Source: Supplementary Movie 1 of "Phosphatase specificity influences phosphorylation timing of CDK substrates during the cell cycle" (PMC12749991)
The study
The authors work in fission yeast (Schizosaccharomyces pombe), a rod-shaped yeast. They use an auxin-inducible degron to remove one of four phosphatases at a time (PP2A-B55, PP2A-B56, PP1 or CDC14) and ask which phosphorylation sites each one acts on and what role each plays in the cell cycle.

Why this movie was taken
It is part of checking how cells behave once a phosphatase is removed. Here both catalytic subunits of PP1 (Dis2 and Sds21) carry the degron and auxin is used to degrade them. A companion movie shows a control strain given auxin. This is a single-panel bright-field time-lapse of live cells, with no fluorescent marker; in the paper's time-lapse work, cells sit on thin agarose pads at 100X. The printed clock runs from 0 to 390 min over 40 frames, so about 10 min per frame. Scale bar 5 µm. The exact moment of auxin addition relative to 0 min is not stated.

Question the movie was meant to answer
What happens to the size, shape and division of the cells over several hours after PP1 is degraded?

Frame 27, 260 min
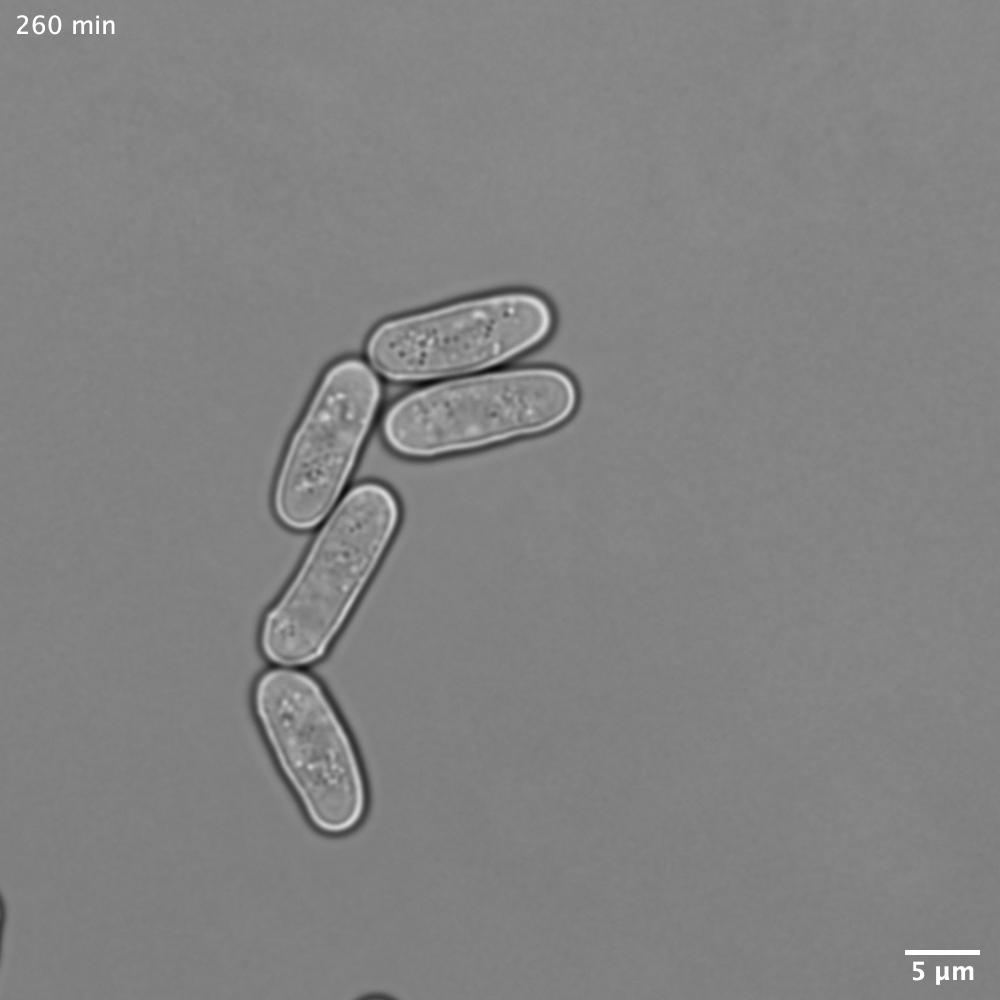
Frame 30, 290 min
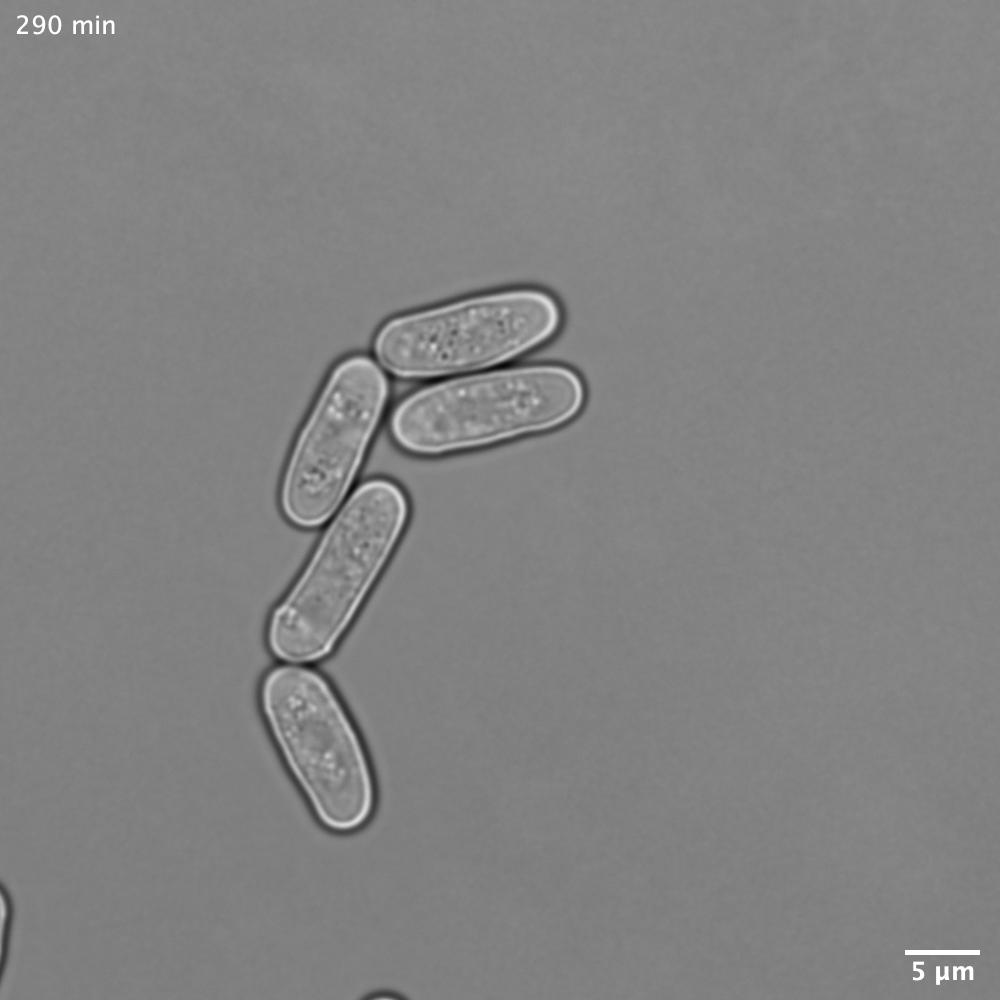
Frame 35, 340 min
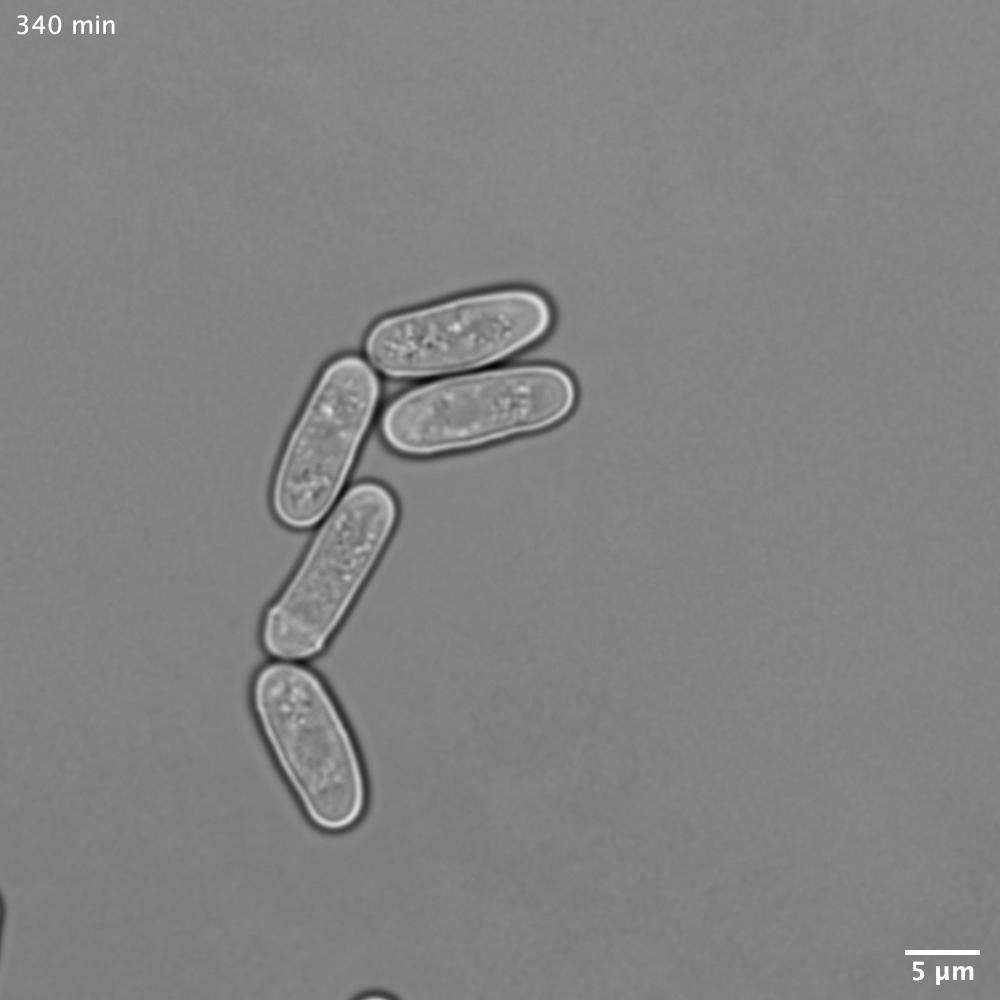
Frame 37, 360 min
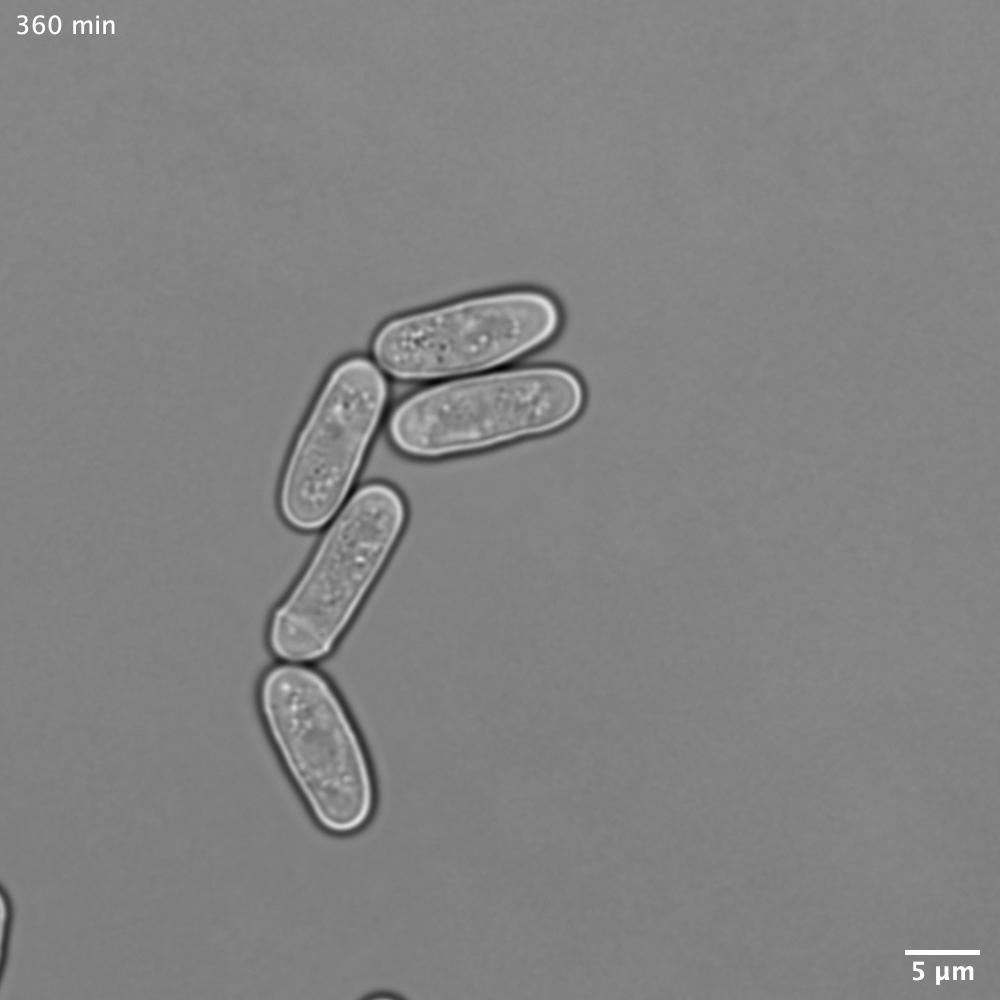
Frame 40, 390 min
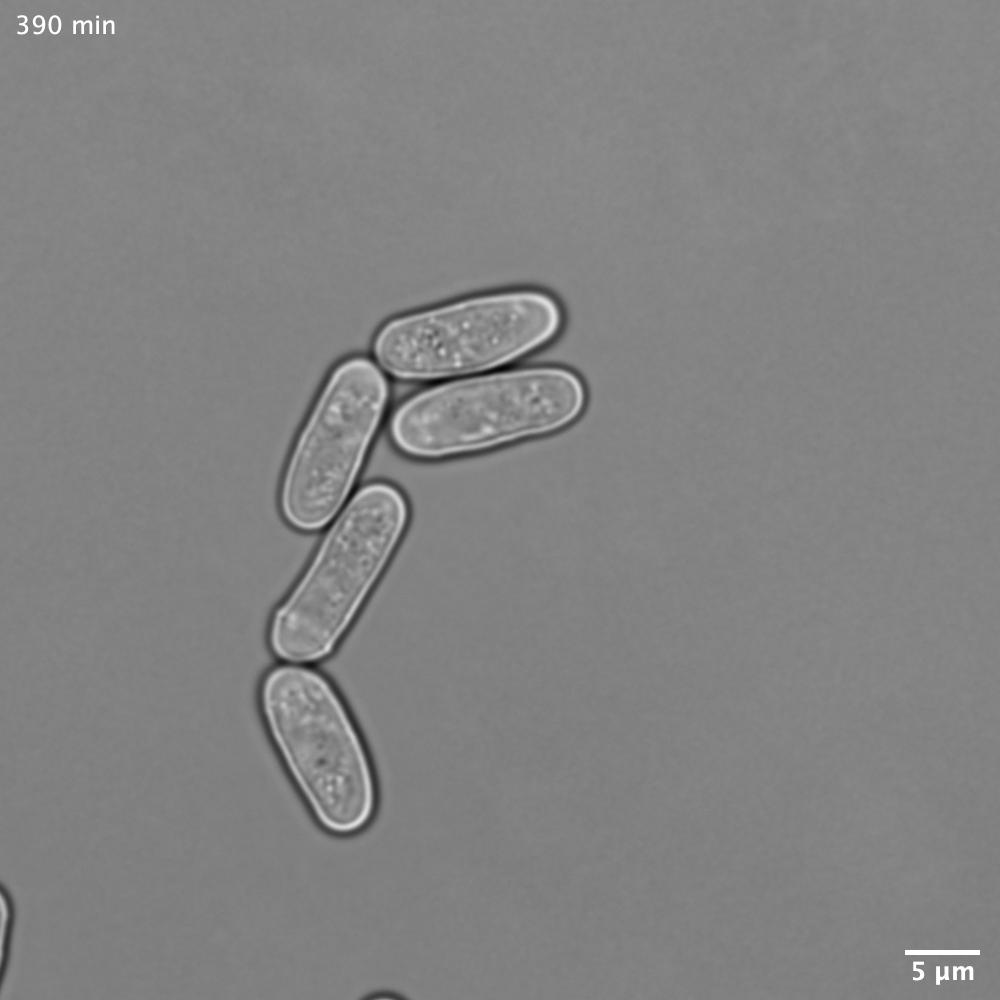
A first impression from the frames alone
One cell suddenly loses about an eighth of its volume, then partly recovers. Seen: between 310 and 330 min the cell shortens by about 0.4 µm and narrows by about 0.2 µm while its neighbours stay full. It has regained about half of the loss by 390 min, with an intact outline. Established: a walled cell shrinks elastically when turgor falls. Inference: a transient leak of solutes and water followed by resealing, perhaps because unfocused growth weakens the wall or membrane. Recovery argues against simple lysis.

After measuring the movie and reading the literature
One yeast cell deflates, then partly refills
Five hours into a movie of fission yeast lacking the phosphatase PP1, one of five cells loses about a seventh of its estimated volume over 30 minutes, evenly along its length, and has regained about half of that an hour later, while its four neighbours do not shrink.

What is missing comes first: this is one event in 1 of 5 cells, seen in one focal plane, with no dye, no volume marker and no second PP1-depleted movie. Neither its mechanism nor a link to PP1 loss can be tested here.

The event itself is solid. Fission yeast hold about 1 MPa of turgor, which stretches the wall. The shouldered cell lengthens slowly to 13.83 µm at 300 min, then measures 13.71, 13.51 and 13.26 µm in the next three frames, while its width falls from 4.16 to 3.92 µm. Its estimated volume drops 14.5% and has regained about half of that by 390 min. Three other outline thresholds give length losses of 3.7-4.0%, and a threshold-free rim-to-rim measure gives 4.4% in length and 5.8% in width. The four neighbours change length by 0.4% or less. The largest one-frame length fall in 285 control cell-intervals was 0.8%, against 0.9, 1.5 and 1.9% in succession here; those control cells are dividing, not arrested. The first reader's numbers hold, but 'suddenly' does not, as the loss spans about 30 min.

Body and cap both shrink: widths fall 5-6% along the cell, though one of two coarse cap-length readings fell only 1.6%. Narrowing argues against tilt. The line across the shoulder is visible hours earlier and is probably the old scar ring. Against a clean reading, edge contrast falls most in the smallest frame and one neighbour dips slightly then, so a small focus shift contributes at 330 min; yet size was already down at 310-320 min with contrast nearly unchanged.

I conclude, at about 80%, that this cell briefly lost part of its turgor and slowly refilled. A leak that sealed and an ion or osmolyte imbalance are about equally likely. No wound or expelled material is seen. Wall weakening by unfocused growth is untested, and the neighbour that widened most did not deflate.

The source paper reports arrest of length extension and metaphase arrest; nothing I read or opened mentions shrinkage, lysis or turgor. The kind of event is already in print: pkd2 mutants include a small fraction of 'deflated' cells 'which shrank temporarily'. What is left as new is one measured time course in a PP1-depleted cell. The deciding test is many PP1-depleted cells beside equally arrested PP1-positive cells, imaged every minute or faster with an impermeant dye and a cytosolic fluorophore: a leak lowers total fluorescence, water loss only concentrates it.

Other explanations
(1) Tilt or focus shift of one cell, about 10%. For: one focal plane only; edge contrast fell most in the smallest frame, and neighbour C also dipped by 3 halo levels. Against: tilt does not narrow a rod; size is down at 310-320 min while contrast is nearly unchanged and stays down after halo contrast recovers; four thresholds and the rim-to-rim measure agree.
(2) Segmentation error, below 2% (also visible by eye).
(3) Osmotic change of the pad, below 3%: 4 of 4 neighbours do not shrink.
(4) Septation or lysis of the cap alone, about 3%: body and cap widths both shrink. A pale line crosses the shoulder at 320-360 min, but a fainter one is seen from 40-140 min, probably the old scar ring.
(5) Early cell death, about 10%, overlapping with the main explanation: the movie ends 60 min after the minimum and fate is unknown.

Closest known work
PMC11277609 (opened, passages): pkd2-81KD and pkd2-81KD myo2-E1 fission yeast contain 'a small fraction of "deflated" cells, which shrank temporarily even in the rich YE medium'; the paper also cites reduced turgor in pkd2 mutants. Same: temporary shrinkage of single cells without lysis. Differs: channel mutant, not PP1 depletion; no volume time course in the passages read. What is left as new: one measured time course in a PP1-depleted cell.
PMC12028594 (opened, passages): review saying Pkd2 regulates the turgor needed for size expansion; no PP1 link in the passages.
PMC8706178 (opened, one passage): echinocandin drugs, lysis by local membrane rupture or death without lysis; no recovery in that passage.
PMC10274794 (opened, passages): S. pombe turgor about 1 MPa; background physics.
Searches on PP1 loss, lysis, shrinkage and membrane or wall repair listed no paper on temporary shrinkage after PP1 loss. The original Pkd2 cell-size papers were not found, so they were not read.

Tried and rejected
Checks gave no output and a check only a timing line because geometry code was slow; a check gave the tracks, a check the threshold checks. Volume alone was rejected as an event detector: B and D show false dips of 5-10% or more from outline leaks before 300 min, without a dip in length. In the control, three cells in the last interval lost 2.9-3.5% or so of area or 0.6% of length as the field crowded and partly defocused, so area changes of about 3% are within error there. Edge cells were too cropped to measure. Interior grey level told nothing. Lysis of the cap alone was rejected.

